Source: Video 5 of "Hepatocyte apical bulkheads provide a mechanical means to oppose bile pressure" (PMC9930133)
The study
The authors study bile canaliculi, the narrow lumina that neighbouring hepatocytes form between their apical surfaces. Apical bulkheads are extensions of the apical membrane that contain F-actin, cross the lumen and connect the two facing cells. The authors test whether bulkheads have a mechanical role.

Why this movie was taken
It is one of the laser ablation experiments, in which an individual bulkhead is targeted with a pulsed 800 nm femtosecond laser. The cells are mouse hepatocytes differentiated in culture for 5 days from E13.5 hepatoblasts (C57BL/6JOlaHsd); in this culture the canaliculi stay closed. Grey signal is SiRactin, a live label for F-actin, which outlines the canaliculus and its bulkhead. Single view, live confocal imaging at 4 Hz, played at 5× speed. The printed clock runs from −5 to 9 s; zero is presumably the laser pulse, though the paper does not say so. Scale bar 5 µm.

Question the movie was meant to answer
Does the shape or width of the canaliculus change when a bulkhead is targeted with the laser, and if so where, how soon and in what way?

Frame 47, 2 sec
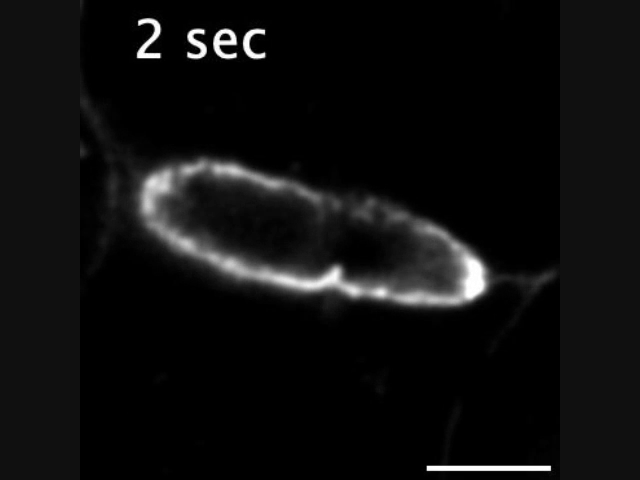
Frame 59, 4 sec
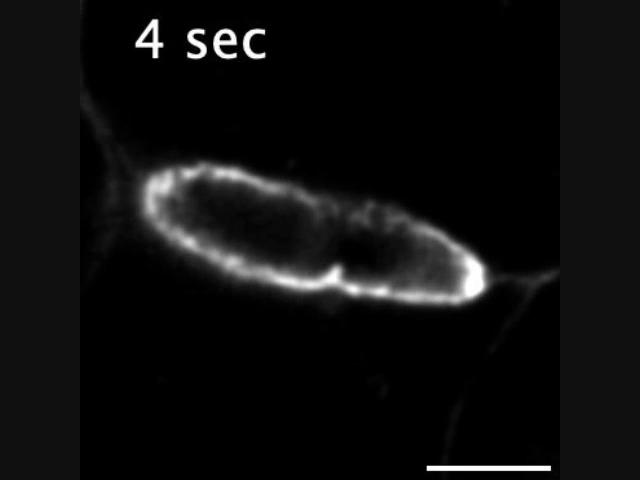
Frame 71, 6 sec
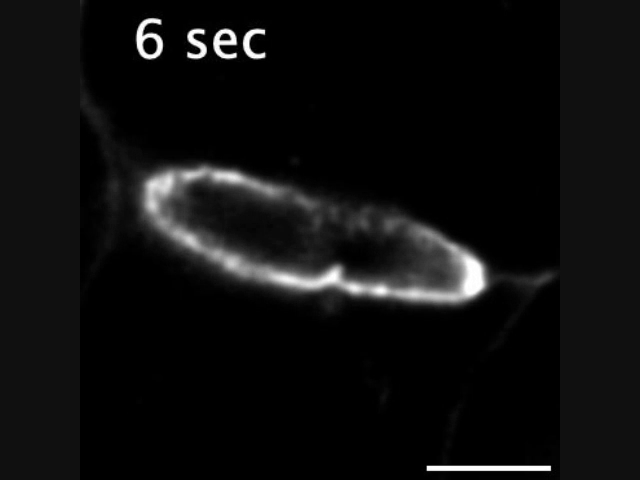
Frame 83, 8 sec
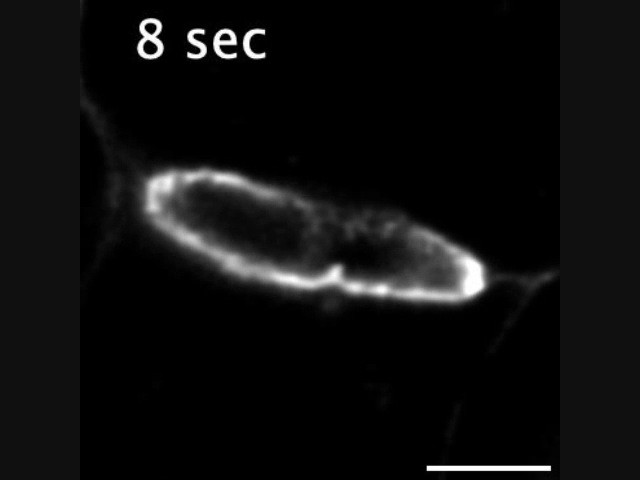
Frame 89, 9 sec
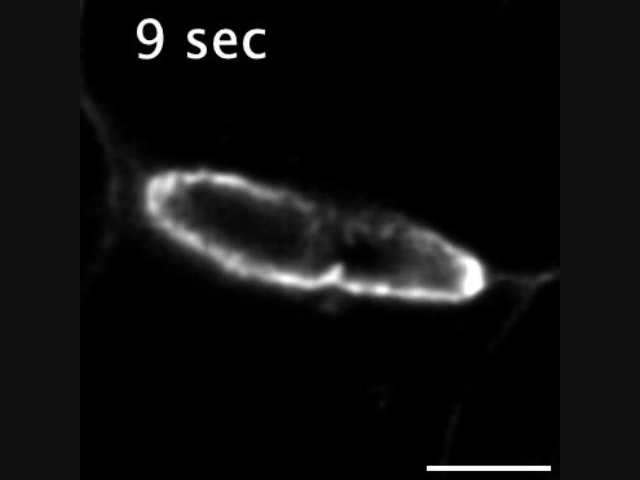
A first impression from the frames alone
A second, slower response: the whole lumen deflates after a single bulkhead is cut, and slows before it collapses. Seen: after the fast step, the section loses about 18% of its area by 9 s, far from the cut as well as near it, at a rate that falls to about 1% in the last second. Nothing drifted before the pulse. Inference: cutting the bulkhead may breach the tight-junction seal it carries, so the bulkhead would be a weak point of the bile barrier as well as a tether. A contraction triggered by calcium entry, or damage to cortex above or below the plane, are alternatives. The slowing could mean resealing, pressure exhaustion or the end of a contraction. The notes report that another bulkhead cut did not deflate, so this outcome varies.

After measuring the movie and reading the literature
Cutting one lumen strut also deflates the canaliculus
In one liver-cell bile lumen, a laser cut through a single actin-rich strut widened the lumen at the cut at once, and the lumen then lost about 17-20% of its imaged cross-section over 10 s; the source paper reports and illustrates this outcome.

What cannot be settled comes first: these movies have no luminal tracer, volume stack, junction label, calcium reporter or myosin inhibition, so how fluid leaves the lumen is untested. What is seen is a shrinking section in one canaliculus, one of two bulkhead-cut movies.

A canaliculus in this culture is a closed, pressurised lumen between two hepatocytes, and a bulkhead is a fold of both apical membranes across it. After the cut, the section first changes shape. Within one frame the cut region widens by roughly 4-8%, the right pole narrows by 0.7-1.8%, and total area stays the same. This looks like fluid shifting into the released region. Then area falls to 0.92 at 4 s and 0.80-0.84 at 10 s, at the poles as well as near the cut. It was flat before the pulse. The long axis loses only 3%. In-plane drift is small, though a dimming fibre leaves some focal change possible.

The slowing is real but limited: narrowing falls from about 2.2%/s to 0.9%/s and reaches no plateau. The movie cannot separate resealing, spent pressure or the end of a contraction.

Video 3, a deliberate membrane puncture, loses a similar 18-20% but faster: half by 1.0-1.5 s, against 4.5-4.75 s here. Video 4, another bulkhead cut, loses about 1%. Puncture is thus enough to deflate a lumen, and cutting a bulkhead does not always do so. My preferred reading is accidental damage to apical membrane at the bulkhead base. The slower course counts against a simple copy of Video 3; a smaller hole or a junctional route could each explain it, and one movie against one cannot choose.

The source paper already reports the finding. Only about 42% of bulkhead cuts avoided noticeable deflation, and Video 5 and Fig. S2 are cited as a cut followed by deflation. Fig. 4a supplies the puncture control. Fig. S3 and the appendix measure and discuss deflation after puncture, and second ablations favoured equalised pressure over healing there. Fig. 5 models cuts but not leakage. Rupture of the apical hepatocyte membrane with bile leakage is known in vivo, and spontaneous canalicular contractions are far less frequent than the seconds seen here.

What is left is a small unquantified detail of one movie: its drainage was slower than after puncture. The observation is confirmed, its proposed junctional cause is unsupported, and the result is in the source.

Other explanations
1. Tight-junction breach (first reader). For: the paper shows bulkhead halves sealed by ZO-1 loops; the slow course would suit a narrow route. Against: no junction or tracer signal, Video 4 did not deflate, and membrane puncture suffices. About 12%.
2. Contraction of the cortex after calcium entry. For: slow onset, and canaliculi contract by myosin (PMC4867683). Against: a closed lumen must still lose or move fluid; the spontaneous contractions there recur every 20-30 min; puncture suffices. About 8%.
3. Focus shift or shape change at constant volume. For: single plane, dimming fibre, rising haze, and the first-frame pole narrowing really is redistribution. Against: 17-20% loss with area flat before the pulse, width lost at both ends, drift at most 0.35 px; the appendix reports no measurable height change on deflation. About 5% as the sole cause of the slow phase.

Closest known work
PMC9930133 (source, opened): nearest. Same movie, same deflation, own puncture control. Left over: the slower course of this one bulkhead-cut deflation and its first-frame pole narrowing are not quantified.
PMC10481669 (opened, keyword passages only): bulkheads in cholestatic adult liver; my search words returned no ablation passage.
PMC6341458 (opened): highlight of Ghallab et al. 2018, rupture of the apical hepatocyte membrane shunts bile to blood after bile-duct ligation; similar leak route, in vivo, no bulkhead cut.
PMC4867683 (opened, keyword passages): myosin-dependent canalicular contractions every 20-30 min.

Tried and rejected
Half-maximum edge tracking failed on thick, patchy walls and is not used. Section widths in Video 3 were too noisy, so filled-section area was used. Area broke at threshold 40 in Video 3 and 25-40 in Video 4, where dim walls drop out. A check returned nothing and was replaced by a check. My earlier description 'near-linear' is dropped: an exponential fits better than a line. My earlier claim of no far change in the first frame is dropped: the poles narrow at once. Faint signal below the bulkhead base steps from 5.2 to 8.9 grey levels at the pulse and reaches 10.1; too faint to serve as a wound marker.

